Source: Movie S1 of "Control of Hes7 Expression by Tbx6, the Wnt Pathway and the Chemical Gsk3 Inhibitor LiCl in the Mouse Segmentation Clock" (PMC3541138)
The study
The authors ask how the gene Hes7 is controlled in the presomitic mesoderm (PSM), the tissue from which somites are made in mouse embryos. They analyse its promoter, and film promoter activity in cultured tails with or without chemicals that affect the Wnt pathway.

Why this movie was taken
It is the control for the chemical-treatment movies. The tail of an E10.5 transgenic embryo carrying a Hes7 promoter luciferase reporter was cut off up to the second somite and cultured at 37°C in medium containing 1 µM luciferin. Single greyscale panel of bioluminescence: brighter means more reporter activity, not tissue thickness. The printed clock runs from 00:00 to 15:00, apparently hours:minutes, over 91 frames, so about 10 min per frame. No scale bar is given, and the orientation of the tail is not stated.

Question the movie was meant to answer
How is Hes7 promoter activity distributed in the untreated tail, and how, if at all, does it change over time?

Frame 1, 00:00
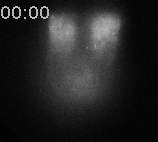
The presomitic mesoderm (PSM) is two rods of unsegmented mesoderm flanking the neural tube and notochord. The tailbud feeds it with cells posteriorly, and somites split off its anterior end. In other work, Hes7 encodes a short-lived bHLH repressor that shuts off its own promoter. With this delayed feedback, cells oscillate with a period of about two hours in mouse, and Notch coupling keeps neighbours in step. FGF and Wnt signalling, strongest posteriorly, help sustain expression there. Phase delays along the axis make activity appear to sweep forward, without cells travelling. This untreated tail will give the baseline for the Wnt perturbations. Luciferase light follows promoter activity with a lag set by reporter turnover.

At the start, promoter activity is already regionalised. Two strong paired domains flank a dim midline, as expected if the PSM expresses the reporter and the axial tissues largely do not. A weaker, broad domain lies in the midline where the two sides converge, probably the tailbud and posterior PSM, which would place anterior at the paired end. The left and right domains roughly match in extent, suggesting similar phase. Perhaps one wave has reached the anterior PSM while the next builds posteriorly, but a single frame cannot distinguish this from a fixed pattern or lingering luciferase.

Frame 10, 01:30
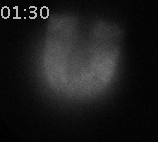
The PSM is running successive waves of Hes7 promoter activity, which settles the earlier question: the pattern is neither fixed nor just lingering luciferase. Cells of the anterior PSM raised their reporter output to a peak around 00:10–00:30, then lost it steeply, halving about every half hour, so roughly a quarter remained by 01:30. The posterior part of each domain faded first, leaving a narrower anterior remnant at 01:00, so shutdown also moved forward. Such a fast loss requires an unstable reporter and fits Hes7 repressing its own promoter, although the repressor itself is not seen here.

Meanwhile activity spread from the posterior midline, whose own output changed little, into both sides, forming a U by 01:20 whose arms are now at least as strong as its base. This supports placing anterior at the paired end. Neighbouring cells probably switch on in sequence, since whole domains appear and vanish without a matching tissue movement. The two sides remain in step, one arm being only slightly stronger. A full period has yet to be seen.

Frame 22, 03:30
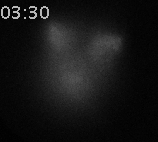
The PSM completes most of a second wave and starts a third. Up to about 02:00–02:10 promoter activity rises in both arms of the U while the first wave's anterior domains fade out. From about 02:00 the posterior PSM loses its signal first, then the middle of each arm, and by 02:50 activity has narrowed into two anterior bands. Posterior cells are thus switching off ahead of anterior ones, as phase-delayed negative feedback predicts.

From 03:10 a new midline domain appears posteriorly, clear by 03:30, so cells that had just dimmed are reactivating. Paired bands plus a midline domain recall the opening pattern, suggesting a cycle of roughly three hours, slower than the usual two. Matching phases by eye is imprecise, and culture may slow the clock; PSM-like tissue grown from ES cells also cycles mostly in 150–180 minutes (PMC5869006).

The new bands lie posterior to the old ones, perhaps because the anterior limit retreats as segments form, though no somites are visible. Both sides remain in step, the arm that was slightly stronger at 01:30 now being clearly so until about 02:40. Output is lower than at 02:10, and phase alone could explain that.

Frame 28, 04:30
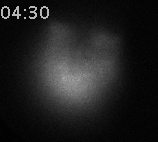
The posterior PSM is driving its third wave while the anterior PSM finishes the second. Reporter output in the posterior midline climbs steadily through the hour. From about 04:10 activity extends forward along both sides, with the midline notch between them staying dim, so by 04:30 the tail again shows a U. Scattered light could widen the glow but would not readily produce that shape, so lateral PSM cells are probably switching on after posterior ones. Falling Hes7 protein probably releases the promoter, with posterior Wnt and FGF supporting its restart, though none of these is visible here.

The anterior bands narrow toward their front edges and fade gradually, as expected where the wave slows and ends.

The earlier U at 01:20 had its strongest signal in the arms; this one is still strongest at the midline, so it is probably at a slightly earlier phase. The interval supports a period of about three hours or a little more. The strong rebound also favours phase, rather than failing tissue or luciferin depletion, as the cause of the low output at 03:30. One side leads slightly in strength.

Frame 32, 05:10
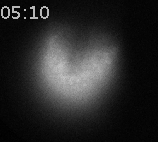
The third wave is moving forward from the posterior PSM into both lateral PSM domains. Reporter output in the posterior midline is still rising at first, then nearly levels off by about 05:00, while both arms continue to strengthen until they match it at 05:10. Lateral cells therefore approach their peak after posterior cells, supporting a phase delay along the axis. The levelling probably means that new Hes7 protein is beginning to restrain the posterior promoter, though no clear posterior shutdown is visible yet.

The second wave's anterior bands fade into a faint remnant ahead of the new arms, so their cells are ending one cycle as cells behind them enter the next. The weaker side largely catches up, keeping left and right close in phase.

The U now resembles that of 01:20–01:50, roughly three and a half hours earlier. Output is climbing overall, however, and such a rise makes a peak appear late, so this is an upper estimate. A period a little over three hours still fits.

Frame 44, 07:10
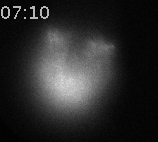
The PSM completes its third wave anteriorly and launches a fourth from the posterior midline. Reporter activity reaches the front of both arms by 05:50, while the posterior midline is already weakening. The middle of each arm then dims, leaving two anterior bands by 06:30 that fade through 07:10. Shutdown thus follows activation forward, as phase-delayed Hes7 feedback predicts, and the bands probably mark cells whose oscillation is slowing before segmentation.

Posterior cells show only a shallow trough around 06:00–06:10 before activity returns, clear by 06:30 and, by 07:10, stronger than the third wave was at 05:10. Residual luciferase, scattered light or imperfect synchrony could fill in that trough. The strong rebound argues against the explant or its luciferin running down.

The preceding posterior trough was at about 03:00, and the anterior cells that peaked near 03:20 on one side peak again near 06:20, so both ends of the PSM repeat after about three hours. The fourth wave extends further into one side, which may reflect a small phase difference or tilt.

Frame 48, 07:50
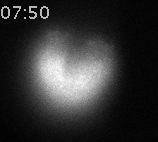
The fourth wave moves out of the posterior PSM into both lateral PSM domains, repeating the forward sequence of earlier cycles. Reporter output in the posterior midline still climbs until about 07:30, then nearly levels off, while one arm keeps strengthening and slightly exceeds it by 07:50. The opposite arm brightens too but stays weaker, so the left-right difference seen at 07:10 persists; a small phase lag or a tilted explant could cause it. The midline notch stays dim as the arms brighten beside it, so scattered light alone cannot explain the spread.

The third wave's anterior bands decay to a faint remnant, consistent with promoter shutdown and reporter loss.

The U of 05:10 has returned after about 2 h 40 min, a little less than the three hours between posterior troughs. The two shapes need not mark exactly the same phase, so this is not yet evidence that the clock is quickening. Output exceeds the third wave's, perhaps through recovery from dissection, better synchrony or luciferin access.

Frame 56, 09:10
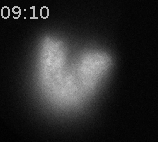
The fourth wave runs out into the anterior PSM while the posterior PSM shuts down behind it. Reporter output in the posterior midline falls from about 08:00, whereas the lateral domains hold their peak until about 08:20–08:30 before declining. By 09:10 activity reaches the front of both arms. Shutdown thus follows activation forward again, as phase-delayed Hes7 repression of its own promoter predicts.

The posterior midline stops falling steeply by about 09:00 and stands out as a separate patch, divided by a dim gap from one arm but still continuous with the other. This is probably the shallow trough before a fifth wave, but no clear rebound is visible yet. The phase resembles that of 06:10–06:30, again giving roughly three hours.

The two arms now nearly match, so the earlier imbalance was not a fixed difference in output. Their fronts lie slightly posterior to the third wave's remnants, consistent with the determination front retreating, though explant movement could contribute.

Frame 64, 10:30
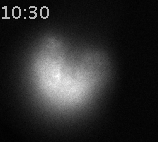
The posterior PSM starts a fifth wave while the fourth dies away anteriorly, confirming that the separate midline patch at 09:10 sat in the trough between cycles. Reporter output there recovers slowly at first, becoming clear by 09:40, then climbs steeply from 10:00 to 10:30. Falling Hes7 protein probably releases the promoter, though the protein is not visible here. Meanwhile the middle of each arm dims, leaving anterior bands by 09:40–10:00 that fade to faint remnants. Bands plus a new midline domain thus recur about three hours after 06:30, strengthening that estimate of the period.

By 10:30 the wave has entered one lateral domain much further than the other. Fronts that nearly matched at 09:10 are followed by unequal starts, so the sides may differ slightly in phase, although tilt could exaggerate this. A small focus at the inner edge of the leading arm persists from 09:40 and brightens with its surroundings. It may be a cluster of highly active cells or a fold that stacks tissue.

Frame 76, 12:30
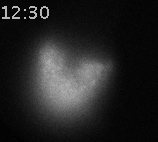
The fifth wave sweeps through both lateral PSM domains and fades anteriorly, while the posterior PSM passes its trough and probably begins a sixth. Reporter output in the posterior midline holds until about 10:50, then falls as the leading arm peaks around 11:10. That peak shifts forward and decays steadily from 11:30. The opposite arm peaks lower and about 20–30 minutes later, and its activity reaches the front by 11:50–12:10. The sides were nearly simultaneous in the second and third waves, so a modest phase lag has probably opened between them, although tilt, less tissue or a shift of that arm could contribute to both differences.

By 12:30 posterior cells are slightly brighter than at 12:10 while both arms still dim, a small rise that resembles the restarts near 06:30 and 09:40 and again fits a period of about three hours. The trough is again shallow, perhaps because of residual luciferase or imperfectly synchronised cells.

The small focus noted at 10:30 is lost by about 10:50, while the arm around it is still bright. That favours transiently active cells over a lasting fold.

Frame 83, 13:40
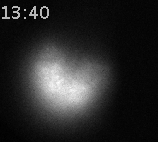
The posterior PSM is driving a sixth wave while the fifth fades anteriorly, so the slight rise at 12:30 was indeed a restart. Reporter output in the posterior midline climbs gently until about 12:50, then steeply to 13:30. From about 13:20 activity also spreads forward into one lateral domain, which by 13:40 matches the midline. The front of that arm dims meanwhile, so its anterior cells are ending one cycle as those behind them enter the next.

The opposite arm keeps fading, with new activity only near its base, where it restarts about 20–30 minutes after the leading side. This repeats the unequal start of 10:30 and supports a modest phase lag between the sides, although tilt or less tissue could still contribute.

The similar pattern three hours after 10:30 again supports that period. Such a strong rebound after more than 13 hours suggests that the feedback clock persists in untreated tissue, with luciferin not yet limiting. Posterior Wnt and FGF signals may help to sustain it, but the movie does not report them.

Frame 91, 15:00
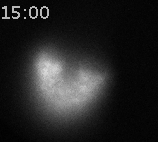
The sixth wave leaves the posterior PSM and runs forward through both lateral domains, with shutdown following behind it. Reporter output in the posterior midline falls from about 14:00, while the leading arm peaks around 14:10–14:20 and then dims from its base, leaving its strongest signal further forward by 15:00. Cells of the opposite arm switch on later and more weakly, and activity nears its front by 14:30–14:50. This supports a modest phase lag as well as lower output on that side. A small focus there, clear at 14:20–14:50, weakens by 15:00 along with the tissue around it, so a cluster of highly active cells cannot be told from locally thicker tissue.

The leading arm peaked about three hours earlier, at 11:10, so the period holds to the end. No seventh wave is visible yet. Untreated PSM thus sustains repeated posterior-to-anterior waves for 15 hours, as expected for delayed Hes7 autorepression, giving the baseline for Wnt perturbation. This control alone cannot show whether Wnt is required.

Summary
PSM cells switch the Hes7 promoter on and off in posterior-to-anterior sequence. In other work, unstable Hes7 protein represses its own promoter after a delay (PMC5869006), Notch synchronises neighbours, and posterior FGF and Wnt support expression; only promoter output is seen here. At 00:00 one wave occupies the paired anterior PSM while the next begins in the posterior midline. That second wave forms a U by 01:20 and narrows into anterior bands by 02:50. Posterior output then passes minima at about 03:00, 06:00–06:20, 09:20 and 12:20 and restarts each time, roughly every three hours. Each time, activity moves into the lateral PSM (U shapes at 05:10 and 07:50, lateral peaks near 11:10 and 14:10–14:20), while shutdown follows from behind. A wave takes about an hour and a half to run from the posterior midline to the anterior bands. Output rises after the early cycles, is high in the fourth wave and remains strong in the sixth, so the tissue keeps cycling. At 15:00 the sixth wave is still running forward. Its signal lies more posteriorly than the first wave's did.

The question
Promoter activity is confined mainly to the two lateral PSM domains and the posterior PSM or tailbud joining them, with a dim midline notch between. It is dynamic, recurring as waves from posterior to anterior about every three hours. The movie answers this clearly for pattern and rhythm: 00:00 shows two overlapping waves, 04:30 posterior activation beneath fading anterior bands, 07:50 the U, 10:30 another posterior-led start, and 15:00 activity strongest forward in one arm. It answers only partly for anatomical limits, since orientation is inferred and no somites are visible, and for exact phase, since frames are 10 minutes apart and light lags the promoter. As a control, it cannot show whether Wnt is required.

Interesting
1. The period stays near 3 h 05 min, longer than the usual two hours, with no clear trend across the movie. Culture could slow the clock, and PSM-like tissue grown from ES cells also cycles mostly in 150–180 minutes (PMC5869006). Embryo age could contribute too, since the mouse clock is thought to slow between E8.5 and E9.5 (PMC7717904). I am sure of the slow period, unsure of its cause. Kymographs from several tails at different stages, with temperature and medium varied, would test this.

2. The active fronts retreat posteriorly with each wave, and the active domain shortens by roughly a third between 00:00 and 15:00, although its posterior edge also moves back a little. Segmentation may be consuming PSM faster than the tailbud replaces it. The retreat is clear, though explant movement may contribute; the cause is uncertain. Brightfield imaging, fixed tissue landmarks and somite staining (Uncx4.1) would test this.

3. Left and right are nearly in step in the second and third waves, but one side then comes to lag by about 15–30 minutes in the fifth and sixth. The same side, slightly the stronger in the second wave, becomes the weaker (10:30, 13:40, 15:00). Left-right synchrony may weaken in explants, or tilt, unequal tissue and movement of one arm may mimic this. I am confident of the unequal output, moderately of the lag. Side-specific period and phase measurements, repeated after turning the explant over and with a constitutive luciferase control, would separate these.

